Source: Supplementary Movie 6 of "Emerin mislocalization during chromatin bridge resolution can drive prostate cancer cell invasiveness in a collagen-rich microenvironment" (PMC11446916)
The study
The authors use cultured human prostate cancer cells and patient tumour samples to study micronuclei (small chromatin-containing bodies separate from the main nucleus) and the nuclear envelope protein emerin, and ask whether where emerin sits in a cell is related to the cell's properties.

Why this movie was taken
It belongs to a 2D random migration test. Live PC-3 cells stably expressing emerin tagged with EGFP (green) were imaged on an Operetta CLS microscope in confocal mode with a 40x water lens, and tracked by hand. The single panel compares a cell with emerin at the nuclear envelope and a cell with an emerin-rich micronucleus; the frames do not label which is which. Nuclei appear blue; the paper does not say which dye this is. No drug treatment is stated. The methods give one image every 7 min for 16 h, but this clip has 6 frames with a printed clock from 0 to 60 min, so its exact interval is unsure. Scale bar 10 µm.

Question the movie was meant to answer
How do cells with these two emerin distributions compare in their movement on a flat surface?

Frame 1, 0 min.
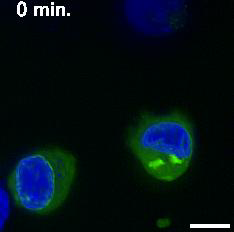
Emerin is an inner nuclear membrane protein. From other work, it binds lamins and the chromatin protein BAF, and helps couple the nucleus, through LINC complexes, to the actin and microtubules that push and pull it as a cell crawls (PMC8537873). It is made in the ER and normally retained at the nuclear rim by those partners. Micronuclei, which form around missegregated or extruded chromatin, can collect emerin and may leave less at the main envelope. The experiment asks whether that redistribution goes with different movement on a flat surface.

Two PC-3 cells show contrasting states. In one, emerin-EGFP outlines a smooth oval nucleus about 10 by 14 µm, with a weaker cytoplasmic pool that is probably ER. The other concentrates emerin in two bright patches, each 3–4 µm long, beside the flattened face of a D-shaped nucleus. Its rim is only slightly dimmer than its neighbour's but stands out less, because its cytoplasm is about half as bright again, so extra emerin outside the envelope is clearer than loss from it. This is probably the micronucleus cell, although the patches show little clear DNA signal. Emerin-rich membrane aggregates remain possible; in other cells, GFP on emerin's C terminus can divert it to lysosomes (PMC12393879). The flattening could reflect a softer envelope or crowding by the centrosome and Golgi. Its cytoplasm bulges on the patch side, with a diffuse fringe beyond the opposite side of the nucleus, but one time point cannot show which end leads. Thin emerin lines already cross its nucleus near one patch, probably envelope folds.

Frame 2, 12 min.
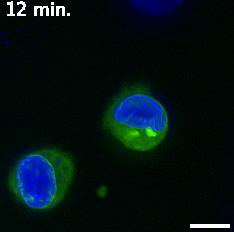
The cell with displaced emerin has moved about 9 µm in 12 minutes, roughly 0.8 µm/min, while the cell with emerin at the nuclear rim has shifted its nucleus by less than 1 µm. That stationary neighbour argues against stage drift. The moving cell travels obliquely to its nucleus–patch axis. The diffuse cytoplasmic fringe leads, so it marks the front; the nucleus lies almost against the margin on the trailing flank, and the rounded, patch-bearing bulge trails to one side. Nucleus, patches and rear edge advance together, so retraction kept pace with forward movement. Probably actin pushes the thin front forward while myosin squeezes a weakly adherent rear, an amoeboid-like pattern. A small free fragment also moved about 17 µm in roughly the same direction, and two nuclei at the field's borders shifted or left, so passive displacement of a loosely attached cell remains possible.

The patches stay on the same side of the nucleus, which keeps its flattened face. One patch looks smaller and dimmer, which may be a change in focal plane rather than emerin loss.

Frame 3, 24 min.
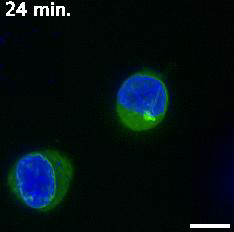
The cell with displaced emerin turns by about 50° and moves more slowly: its nucleus and rear edge advance about 5 µm, near 0.4 µm/min, roughly half the earlier pace. It also rounds up, narrowing from about 16 to 14 µm as its side margin draws in and the front fringe shrinks. Probably cortical myosin tension now outweighs protrusion and adhesion. Passive displacement remains possible, because the fragment has left its earlier place and out-of-focus nuclei come and go, suggesting loosely held cells nearby.

The nucleus rounds with the cell, widening from about 9 to 10 µm across its flattened face, so that flattening was at least partly reversible. Only one bright emerin patch remains visible, still against the rear of the nucleus; the other may have left focus or joined it. The emerin lines near this patch are now longer and clearer, and are probably envelope folds.

The cell with rim emerin stays in place, its oval nucleus and cytoplasm almost unchanged, so the difference in movement persists.

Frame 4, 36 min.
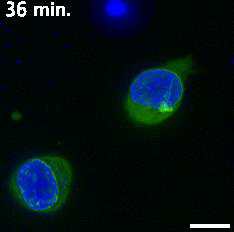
The cell with displaced emerin re-polarises: it pushes a fan-shaped protrusion about 5–6 µm beyond its nucleus, where only a faint fringe lay before. Emerin-EGFP reports cytoplasm or ER entering the protrusion, and actin assembly probably drives its extension, perhaps helped by myosin pressure from behind. Nucleus and rear edge turn toward that side and follow by about 3–4 µm, near 0.3 µm/min, slightly slower than before. A new front near the direction of travel favours active crawling over passive displacement, though an out-of-focus nucleus and a fragment newly in view show that loose material still moves nearby.

The emerin patch keeps its place on the nucleus and travels with it, so it is probably attached. Because the cell has turned, that place is now nearer the flank than the rear. The emerin line leading from it persists, supporting a stable envelope fold, but the patch still has no distinct DNA body.

The rim-emerin cell shifts only about 1 µm, and a nearby speck moves similarly, so this may be drift. Its nucleus tilts slightly without a new protrusion.

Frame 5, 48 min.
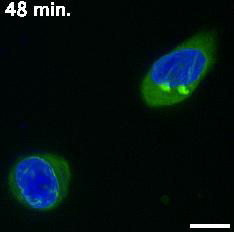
The cell with displaced emerin turns its new protrusion into forward travel. Its front and nucleus each advance about 8 µm, near 0.65 µm/min and about twice the previous pace, while the rear edge gains only about 6 µm, so the cell stretches into a spindle along its path. Probably the front has gripped the surface and actomyosin is drawing the nucleus forward faster than the rear lets go. This sequence of protrusion, then nuclear advance, strengthens the case for active crawling.

The nucleus lengthens and narrows with the cell, to about 14 by 9 µm, suggesting that it yields to these forces. Two bright emerin patches are again visible, one at the rear of the nucleus and one nearer its flank, so the missing one was probably out of focus or merged, not lost. A second emerin line now runs across the nucleus, so lines lead towards both patches, consistent with envelope folds anchored near them.

The rim-emerin cell shifts by less than 1 µm and shows no new protrusion.

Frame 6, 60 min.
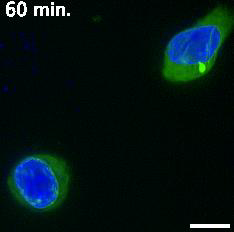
The cell with displaced emerin completes the stride: its rear edge advances about 8 µm, against about 6 µm in the previous interval, while its nucleus gains about 7 µm. The cytoplasm behind the nucleus shortens by about 1 µm, so the rear has probably let go of the surface under actomyosin tension. The cell stays polarised and elongated, but the side of its leading end is now cut off by the edge of the view, so whether it is still lengthening cannot be judged; the visible front has advanced at least about 7 µm. Protrusion, nuclear advance and then rear catch-up fit active crawling better than passive drift.

The nucleus keeps its elongated shape, and its emerin lines travel with it, as expected for stable envelope folds. One emerin patch is now a compact teardrop whose narrow end points to the nucleus, suggesting a tether. A faint glow at the nuclear edge replaces the other patch, which probably left the focal plane. Neither shows clear DNA, so micronucleus identity remains unproven.

The rim-emerin cell stays put. Over the hour, the other cell's nucleus travelled roughly 32 µm, about 0.5 µm/min. This pair links displaced emerin with greater movement, but cannot show that it causes it.

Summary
Emerin normally sits in the inner nuclear membrane, where other work shows that it binds lamins and BAF and helps couple the nucleus to the cytoskeleton (PMC8537873). One PC-3 cell keeps emerin mainly at the rim; the other holds it in bright patches and a brighter cytoplasm, with a rim only slightly dimmer than its neighbour's. From 0 to 12 min, the patch-bearing cell moves about 9 µm, fringe first and oblique to its nucleus–patch axis, with little change in shape, so passive displacement may contribute. It then turns, slows and rounds.

By 36 min, it extends a new front. Nuclear positions at 0, 12 and 36 min show a turn of roughly 75°. From 36 to 48 min, front and nucleus outpace the rear and the cell elongates. By 60 min, the rear catches up, probably through actomyosin contraction and adhesion release; part of the front then lies beyond the view. The nucleus changes from D-shaped to rounder to elongated, while the visible patches stay beside it. The rim-emerin cell's nucleus ends within about 1 µm of its start.

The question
The movie answers this partly. The patch-bearing cell's nucleus follows a path of about 32 µm but ends about 24 µm from its start, averaging roughly 0.5 µm/min along the path; the rim-emerin nucleus has almost no net displacement. The 0 and 60 min frames show this contrast. The 36, 48 and 60 min frames give the best evidence for active crawling, whereas 0–12 min is ambiguous because a loose fragment drifted roughly the same way. In other work, emerin knockdown increased migration of PC-3 cells (reviewed in PMC11310284), which makes a link plausible. With one cell of each kind, the movie cannot show a general difference or a cause. The patches also lack clear DNA, so identifying the micronucleus cell remains an inference. Total emerin-EGFP signal is also higher in the moving cell in every frame, so expression level could differ as well as location.

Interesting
1. Emerin lines cross the nucleus beside one patch from 0 min onward, and a second line leads towards the other patch at 48 and 60 min. They may be envelope folds anchoring the patches, or sites where envelope membrane is drawn out. Confidence in the lines is high, in their nature moderate. Test with z-stacks, lamin co-labelling and correlative electron microscopy.

2. The patches keep nearly the same bearing from the nuclear centre, within about 16°, through the whole hour, although travel turns by roughly 75° between 12 and 36 min. One patch therefore passes from near the rear to the flank. Nucleus and patches may translate as one unit without rotating to match the new polarity. Confidence is moderate with two landmarks and few frames. Test by tracking chromatin, centrosome and patches together in 3D.

3. The rim-emerin nucleus tilts progressively by roughly 25° over the hour while its centre barely moves, and the cytoplasm beside it draws in slightly. Cytoskeletal forces may still act on this nucleus without polarised crawling, or a 3D tilt may mimic rotation. Confidence is low to moderate. Test with volumetric tracking under LINC disruption or dynein inhibition.

